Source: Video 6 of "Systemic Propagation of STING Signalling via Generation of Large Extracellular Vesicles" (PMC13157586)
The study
The authors use a Drosophila larval tumour model, clones in the eye-antennal discs that express oncogenic RasV12 and lack the polarity gene scribble (RasV12, scrib-/-), to ask whether tumour cells shed large extracellular vesicles (over about 1 µm), and to test what the cytosolic-DNA sensing protein STING does in these cells.

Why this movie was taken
It is one of a set of four matched movies (Videos 5-8): tumour clones without knockdown, and clones with Sting knocked down by one of three RNAi lines. This one is RasV12, scrib-/- with Sting RNAi line NIG R-1. The dissected eye disc is filmed live ex vivo by confocal microscopy. GFP (green) marks the clonal cells; other cells are not labelled. Single panel, z-projection of a 10 µm stack, 22 frames about 1 min apart; the printed clock runs from 0 to about 21 min (the legend says 22 min). Scale bar 5 µm.

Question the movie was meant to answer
What happens at the edge of the GFP-labelled tissue and in the space outside it over this time, and are any separate GFP-positive particles seen?

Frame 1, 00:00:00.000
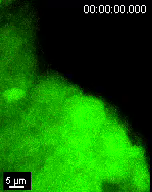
The tissue is a tumour clone in a larval eye disc, an epithelial sac in which Scribble normally helps to maintain apical-basal polarity and restrain growth. Losing Scribble disrupts that order, and in other work RasV12 turns such cells, which would otherwise be eliminated by their neighbours, into overgrowing, invasive tumours. GFP fills the clonal cells, so any sizeable piece of cytoplasm they shed should appear as a labelled body outside the tissue. Large vesicles usually arise when cortical actomyosin contraction drives the membrane outward and the bulge pinches off. Here Sting, best known for signalling downstream of cytosolic DNA, is knocked down in the tumour cells, and the test is whether their edge still sheds.

At the start the clone is a compact, continuous mass. Its margin is gently lobed, with strongly labelled bulges roughly 10 µm across, closer to whole cells or cell groups than to vesicles. GFP level varies between regions, probably from differences in expression, depth and cell packing in the projection. A faint fringe beyond the brightest lobes could be thin or deeper cells, or blur. The compact bright body in the dimmer region lies over tissue, so it cannot be called shed. I see no separate GFP-positive particle in the outside space.

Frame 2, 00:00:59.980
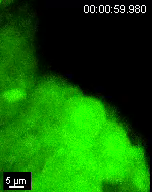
The Sting-knockdown clone holds its edge steady over this first minute, with no outward bulge, constriction or detached GFP-positive body. The lobes along the margin keep their outlines and the notches between them stay in place. In other cells, actomyosin-driven blebs typically swell within tens of seconds and retract within a minute or two, so lobes this large and stable fit better with whole cells or cell groups held together in the tissue. A small bleb that came and went between the two time points would be missed.

The dim fringe outside the brightest lobes is still there in the same places, so it is not random noise, though deeper or weakly labelled cells and out-of-focus light both remain possible. The compact bright body over the dimmer tissue has barely moved, which suggests that it is a cell or fragment held within or against the tissue, not one drifting free.

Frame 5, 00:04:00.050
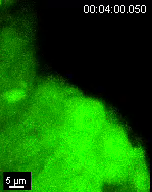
The Sting-knockdown clone keeps its margin intact through four minutes. The same lobes and notches persist at each one-minute time point, with no bulge narrowing to a neck and no GFP-positive body in the outside space. This strengthens the reading of the lobes as cells or cell groups held in the tissue, probably by remaining adhesion and a cortex that is not tearing from the membrane. Blebs lasting under a minute could still be missed, and whether Sting loss explains the quiet edge needs the matched tumour without knockdown.

The compact bright body stays where it was but looks slightly more tapered and tilted, with a faint neighbouring spot a little clearer. A rounded or dying cell reshaping in place would fit, as would a slight shift in depth. A small darker patch within the dimmer tissue also becomes a little more distinct, perhaps an unlabelled cell, a nucleus or a gap, but the change is close to the noise.

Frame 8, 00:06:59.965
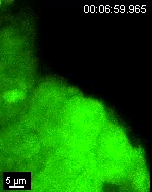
The Sting-knockdown tumour edge stays closed through seven minutes. Each marginal lobe keeps its outline at every time point, none swells or narrows to a neck, and no GFP-positive body appears in the outside space. An intact, poorly motile margin fits cells still held by their neighbours, though adhesion and cortical tension are not visible here.

Inside the clone, the seam between the two brightest lobes and the dim groove beside the compact bright body look somewhat sharper, which supports reading the lobes as separate cells or cell groups. The cells may be rearranging slightly along these borders, but a small drift in depth would do the same, and nothing moves across them.

The compact body has lost its taper and is a plain oval again in the same place, so the earlier reshaping was probably fluctuation rather than a dying cell changing form. The small dark patch persists, so it is a real feature, still of unknown identity.

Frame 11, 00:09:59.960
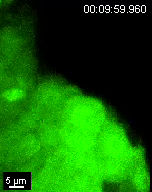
The Sting-knockdown clone still sheds nothing visible at ten minutes. Its marginal lobes stay joined to the tissue, none narrows to a neck, and the outside space holds no GFP-positive body. The edge has now been quiet for several times the usual lifetime of a bleb, so sustained blebbing of large, visible bulges looks unlikely here, though brief or small blebs could still be missed.

Inside the dimmer tissue, a rounded GFP-positive profile about 6-7 µm across, faintly visible in the same place earlier, is a little easier to see, with a dim border along its outer side. Its size fits a small cell or a GFP-rich nucleus. Because it was already there, a resident cell or nucleus fits better than a cell that has just rounded up, and with tissue around it, it is not a shed vesicle.

The small dark patch beside this profile keeps its contrast with the surrounding tissue. It sits next to the dim border, so it could be a widened junction between cells, an unlabelled cell or a gap. The compact oval body remains in place.

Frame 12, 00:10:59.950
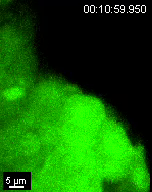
The Sting-knockdown clone shows no shedding event over this minute, although its whole tissue shifts. The margin, the compact oval body and the rounded profile in the dimmer region all move toward the outside space by about 0.4 µm. Because structures deep within the clone move with its edge, the tissue has probably drifted or flexed as a unit, with no sign of cells crawling past one another or of cortex pushing membrane outward locally. The marginal lobes stay broad-based and joined to the tissue, and no GFP-positive body lies in the outside space.

Within the dimmer tissue, the rounded profile keeps its brightness and its dim border, and the seam between the two brightest lobes is unchanged beyond noise. A cell rounding up for division or death would be expected to change its outline over minutes, so this steadiness again favours a resident cell or nucleus.

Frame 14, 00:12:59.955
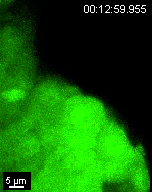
The Sting-knockdown clone still holds its margin closed at thirteen minutes, and the whole tissue moves back. The edge and the compact oval body return together by about 0.4 µm, undoing the outward shift of the earlier minute. The tissue is therefore wandering back and forth as a unit, and this is neither steady settling nor local protrusion. Its lobes stay broad-based, no neck forms, and no GFP-positive body appears outside.

The seam between the two brightest lobes stays in the same place over both minutes, so it is probably a lasting border between cells or cell groups. Each lobe has a rounded GFP-rich core about 7-8 µm across with a dimmer rim, and both cores have been there since the start. Soluble GFP often enters nuclei, so these could be nuclei surrounded by cytoplasm, or simply the thickest parts of the cells. The cores lie near the top of the display range, which hides structure inside them, and without a nuclear marker this stays open.

The compact body keeps its brightness, size and place. Its outline is slightly uneven, but no pieces separate from it, so there is no sign of fragmentation.

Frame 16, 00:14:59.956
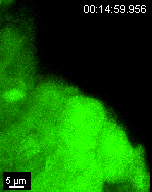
The Sting-knockdown clone still releases no visible GFP-positive body by fifteen minutes. Its marginal lobes remain broad-based and the outside space is empty, so the cells at this edge show neither large blebs nor pinching-off at one-minute sampling. The one change at the margin is in the small outermost lobe. Its top was flat at the start, and its tip now stands about half a micron above the notch beside it at each time point. That is far too small and too broadly attached for a vesicle about to leave, and a slight change in cell shape or depth would explain it.

Inside the largest lobe, the space below the rounded GFP-rich core brightens until core and tissue merge into one continuous band. Both are now near the top of the display range, so this does not help to tell a nucleus from overlapping cells or a thicker region. The neighbouring lobe keeps its bright centre, and the seam between the two remains, which again supports a lasting border between cells or cell groups.

The compact body stays an oval of steady brightness, with a faint spot beside it, and shows no sign of breaking up.

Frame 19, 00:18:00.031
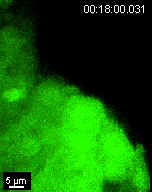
The Sting-knockdown clone keeps its margin closed through eighteen minutes, and its cells neither bleb visibly nor pinch anything off. The lobes stay broad-based with their notches in place, including the one beside the small outermost lobe. A barely detectable speck in the outside space at the last time point appears only once and is far smaller than a 1 µm vesicle, so detector noise explains it better than shedding.

Inside the tissue, the rounded GFP-positive profile in the dimmer region keeps its place and size for all three minutes while its outline strengthens and fades slightly. It is therefore probably a resident cell or nucleus, with no sign of division or death. The core of the largest lobe stays merged with the bright tissue below it, so whether it is a nucleus or a thicker region remains open. The compact oval body also stays whole and in place.

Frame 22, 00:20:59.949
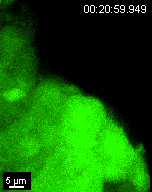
The Sting-knockdown clone reaches the end of the recording, at 21 minutes, with its margin closed. Its broad lobes stay joined to the tissue, and the outside space holds no GFP-positive body of vesicle size. The tiny speck from eighteen minutes is absent at the end, which supports noise.

The small outermost lobe goes on changing slightly. Its outer flank has drawn in by about half a micron over these three minutes, and its tip stands roughly 0.7 µm above the neighbouring notch, but it stays attached and nothing pinches off. GFP signal in this lobe is now about a quarter lower than at the start, and the dim fringe beside the brightest lobes has faded by about 30%, while the dimmer interior tissue has kept its brightness. Uniform bleaching would not spare the interior, so the outer cells have probably thinned, pulled back a little or shifted in depth. Within the largest lobe the core stays merged with the tissue below, and the seam beside it remains in place.

These cells therefore show no detectable large-vesicle release here. That would fit a need for Sting in shedding, but one field cannot establish it, and small or sub-minute events could be missed.

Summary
RasV12, scrib-/- cells combine growth signalling with disturbed epithelial polarity. GFP fills their cytoplasm, so a large piece that was shed should appear as a labelled body outside the tissue. In cultured cancer cells, vesicles of 1-10 µm can form when membrane blebs are shed (PMC4484459). In this Sting-knockdown clone, neither blebbing nor pinching-off is seen. The margin is a continuous row of broad lobes, probably cells or cell groups, from 0 to 21 minutes, and none narrows to a neck. The whole tissue wanders back and forth by up to about half a micron: it moves inward by 4 minutes, outward at 11 minutes and back by 13. The edge and inner structures move together, which fits tissue motion more than crawling cells. Borders and rounded cores inside the clone stay in place, with no sign of division or death. The lasting change at the edge is small. The outermost lobe draws in by about 1 µm, mostly after 10 minutes, and its tip becomes notched while staying attached. GFP in that lobe and in the dim outer fringe falls by about a quarter to a third, while the dimmer interior keeps its brightness.

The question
The edge of the GFP-labelled tissue stays closed, and no separate GFP-positive particle of vesicle size appears in the outside space in any of the 22 frames. One tiny speck near 18 minutes, about 0.3 µm across, was gone at the end and is probably noise. In the matched tumour without knockdown (Video 5), separate rounded particles about 1-3 µm across lie beside the edge and shift position from minute to minute, so bodies like those would have been seen here. A bright patch cut off by the corner of the field, near the dimmest tissue, is present from the start and cannot be classified. The movie answers clearly for large, bright, lasting particles in this field. Blebs shorter than a minute, very dim vesicles, or ones leaving the 10 µm stack could be missed. It cannot show that Sting is required. The field filmed with a second line (Video 7) also lacks particles, but in a separate recording of this same line (Video 10) GFP-positive bodies about 2 µm long appear outside the tissue near its end, so release may be reduced and not absent. Counts over many discs are needed.

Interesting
First, the outermost lobe is flat-topped for the first several minutes, then gains a notch of about half a micron by 13-15 minutes and roughly 0.7 µm at the end, as its outer flank draws in and dims. The cell could be retracting or thinning, though a depth change could look the same. I am confident of the change but not of its cause. Faster imaging of single slices with membrane and myosin markers would test this.

Second, a compact oval body, roughly 6 by 3 µm, stays within or against dimmer tissue throughout, with nearly steady brightness. It could be a rounded or dying cell, an engulfed fragment, or a strongly expressing cell. I am confident that it persists, but not of its identity. Staining for cleaved caspase (Dcp-1), DNA and membrane, with orthogonal views, would separate these.

Third, a GFP-poor, straight-sided gap lies beside the brightest cells. Its upper boundary moves with the tissue, so it shows slightly less of itself at 4 minutes than at the start, and it becomes about a quarter darker by the end. It could be unlabelled neighbouring cells, or a fold or lumen into which vesicles might be released unseen. The edge of the field cuts it off, so its true size is unknown. A membrane dye and a fluid-phase dextran over a larger field would show which.

